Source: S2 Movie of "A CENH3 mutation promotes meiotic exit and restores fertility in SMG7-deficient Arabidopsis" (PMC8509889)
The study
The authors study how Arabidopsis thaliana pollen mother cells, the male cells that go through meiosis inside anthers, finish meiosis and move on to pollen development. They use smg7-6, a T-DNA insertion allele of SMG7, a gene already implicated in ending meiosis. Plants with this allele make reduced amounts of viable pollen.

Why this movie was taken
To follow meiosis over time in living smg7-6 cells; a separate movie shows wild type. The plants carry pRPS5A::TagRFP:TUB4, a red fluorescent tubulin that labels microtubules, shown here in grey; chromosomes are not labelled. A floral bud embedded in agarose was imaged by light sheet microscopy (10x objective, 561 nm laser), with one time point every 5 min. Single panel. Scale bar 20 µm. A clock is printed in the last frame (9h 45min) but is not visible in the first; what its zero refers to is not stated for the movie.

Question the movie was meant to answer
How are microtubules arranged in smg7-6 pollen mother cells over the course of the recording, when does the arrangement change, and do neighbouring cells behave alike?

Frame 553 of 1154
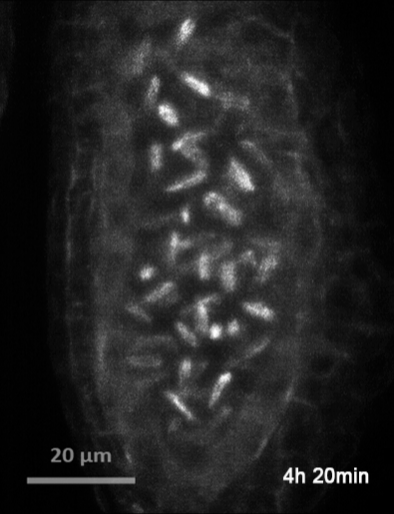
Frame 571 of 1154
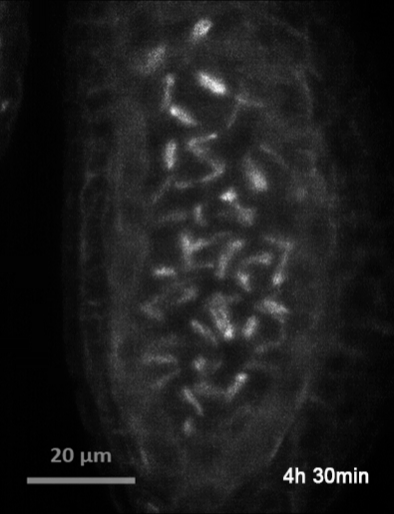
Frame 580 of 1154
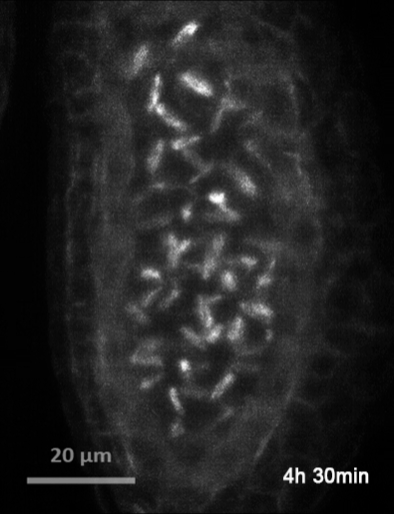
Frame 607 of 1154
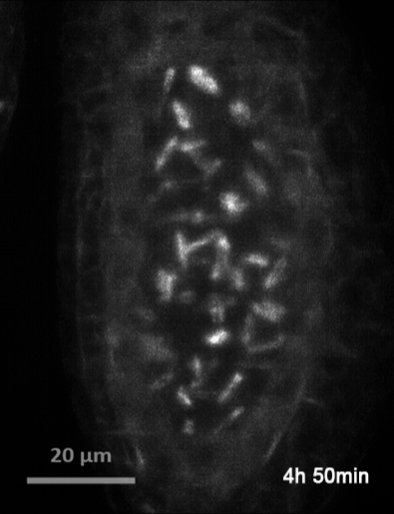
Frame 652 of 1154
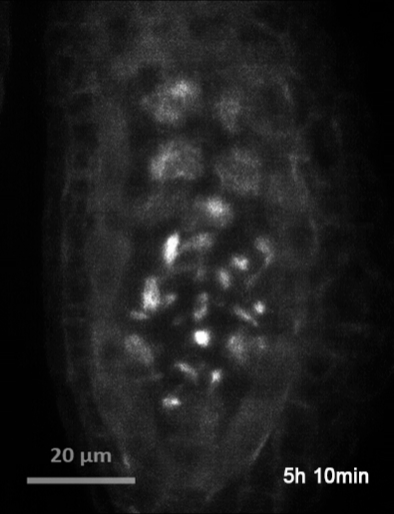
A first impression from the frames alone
Extra rounds start at both ends and reach the middle last, with a lag that grows each round. Seen: in round three, the upper and lowest cells have meshes or small arrays at 3h 40min while middle cells are diffuse, and the middle follows within about 15-20 min. In round four, the upper cells and lowest cell have rods at 8h 10-8h 30min while the middle is still diffuse until about 8h 50-9h. The same spatial pattern returns with a larger lag. Inference: independent random drift alone need not repeat the same geometry, so a standing gradient in cycle speed or developmental age may be exposed as coupling through shared cytoplasm weakens.

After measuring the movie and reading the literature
Extra spindle rounds began at locule ends
In one filmed anther lobe of a mutant whose pollen mother cells keep rebuilding spindles, all 5 followed cells near the two ends began the fourth round 35 to 70 minutes before all 6 followed cells in the middle, up from about 5 to 17 minutes a round earlier, but the one other mutant lobe filmed did not repeat this.

The claim that most needs a test, that smg7-6 locules in general run extra rounds from the ends inward, fails the only one available. S3, the other mutant movie, shows early bottom cells at its first recorded entry but no ends-to-middle delay afterwards, and its next round is led by a mid-locule cell. So the pattern is 1 of 2 lobes. Testing it properly needs more anthers followed in three dimensions, which do not exist here.

Within this movie the observation is real. I recovered the 127 true time points and timed eleven cells by open eye, by two automatic measures and on shuffled, unlabelled crops. In round 4 all 5 end cells start before all 6 middle cells, with a mean lag of 47 to 51 min. The lag is 3 to 6 min at meiosis II, 5 to 17 at round 3 entry and 24 to 25 at round 3 exit. Its growth is shared by every method; its size at round 3 entry is not, and the automatic measures do not separate the groups there. In meiosis I only the lowest cell leads, seen by eye alone.

The form is not symmetrical: graded from the top, abrupt at the bottom, with the cell above the lowest one timing with the middle.

What is secure is a difference in pace from round 3 to round 4. That interval lasts 245 to 265 min in 5 of 5 end cells and 285 to 295 in 6 of 6 middle cells in the masked score. The slowdown appears both while spindles stand and between rounds. Since meiosis I order does not predict it, inherited age is a poor explanation.

In my first draft I said the middle was 12% slower in both late intervals. That does not survive: the automatic ratio for meiosis II to round 3 is only 1.01 to 1.05, and a cell's period in one interval does not predict the next. Lasting speed differences are therefore suggested, not shown. Loss of cytoplasmic coupling, the reader's idea, is untested because nothing here reports exchange. Uneven imaging conditions cannot be excluded either.

The source paper plots durations of single cells without positions (Fig 3); its fixed loculi (Figs 1, 5) give no timing order. The nearest known result is from the same group: meiosis I begins about 4 min later at the tip than at the base of a locule. A both-ends lead that grows over extra rounds is what remains new, as one lobe's pattern.

Verdict: true and measurable here, unrepeated in the second lobe, cause open.

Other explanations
1. Age inherited from meiotic entry. For: the lowest cell enters meiosis I first, and a base-to-tip gradient of about 4 min is published. Against: 4 of 5 end cells enter meiosis I with the middle; meiosis I order does not predict rounds 3 or 4 (rho 0.22, -0.01, open eye). About 10%.
2. Drift that happens to be shared by neighbours. For: S3 has a mid-locule leader and poorly kept order; per-cell periods are not correlated across rounds automatically; a leading cell stays ahead, so kept rank alone is weak evidence. Against: the III-IV interval itself differs, 5/5 against 6/6. About 20%.
3. Loss of cytoplasmic coupling, the reader's inference. For: timing is tight through meiosis II and looser later. No channel or exchange is visible: untested. It could be why speed differences appear, so it is not exclusive. Whether looseness rises stepwise or gradually cannot be decided, because the II-III ratio differs by method.
4. Signal travelling from the ends. For: graded top order in round 4. Against: order already present at round 3 exit, and the bottom step is abrupt. About 5%.
5. Imaging conditions (light dose, depth, heating, medium access along the lobe). Not testable here. About 15%.
6. Cell size or tubulin amount. Tubulin brightness showed no relation (rho 0.22, 0.33, n.s.). Nuclear ring radius gave rho -0.63, p 0.04, in the direction larger = earlier, but the fit failed visibly on several cells; a size effect is neither shown nor excluded.

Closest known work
Nearest: PMC7012603 (opened by passages), the same group's light sheet paper. Meiosis is highly synchronous within a locule, with tip cells about 4 min behind base cells in meiosis I. Same: ordered timing along a locule. Left as new: extra rounds, a lead at both ends, growth to about 47 min, in one lobe.
PMC8509889, source paper (opened): per-cell durations, no positions.
PMC6559805 (opened by passages): mentions asynchrony arising in late meiosis; no spatial order in passages read.
PMC13284301 (opened by passages): SMG7 and eIF4A bodies; nothing on cycle order in passages read.
PMC8138938 (not opened, abstract): channels between tobacco meiocytes; relevant only to coupling.

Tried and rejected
Measurements that went against my reading or failed:
- Half-rise threshold: round 3 lag only 7 min; per-cell ranks uncorrelated between rounds (rho -0.21, 0.10, 0.29).
- Automatic step fit, II to III entry ranks: rho -0.01 and 0.21, n.s.; III to IV entry: 0.30 (n.s.) and 0.62 (p 0.04); III entry to III exit: 0.21 and 0.41, n.s..
- Masked II to III ranks: 0.40, n.s..
- Constant 12% slowdown claimed in my first draft: not supported automatically for II-III; withdrawn.
- Step fit for meiosis I failed, giving lags 2.5 and -9 min.
- S3: no relation to distance from centre in 4 of 4 transitions (all p >= 0.12); entry-to-entry rank 0.17 and 0.30, n.s.; exit-to-entry 0.31 and 0.16, n.s.. Fixed positions in a drifting, overlapping field make this less secure.
- Size: unreliable; brightness: no relation.
- Searches returned no report of a growing both-ends lag.
Not possible here: 3D tracking, several anthers, cytoplasmic exchange.

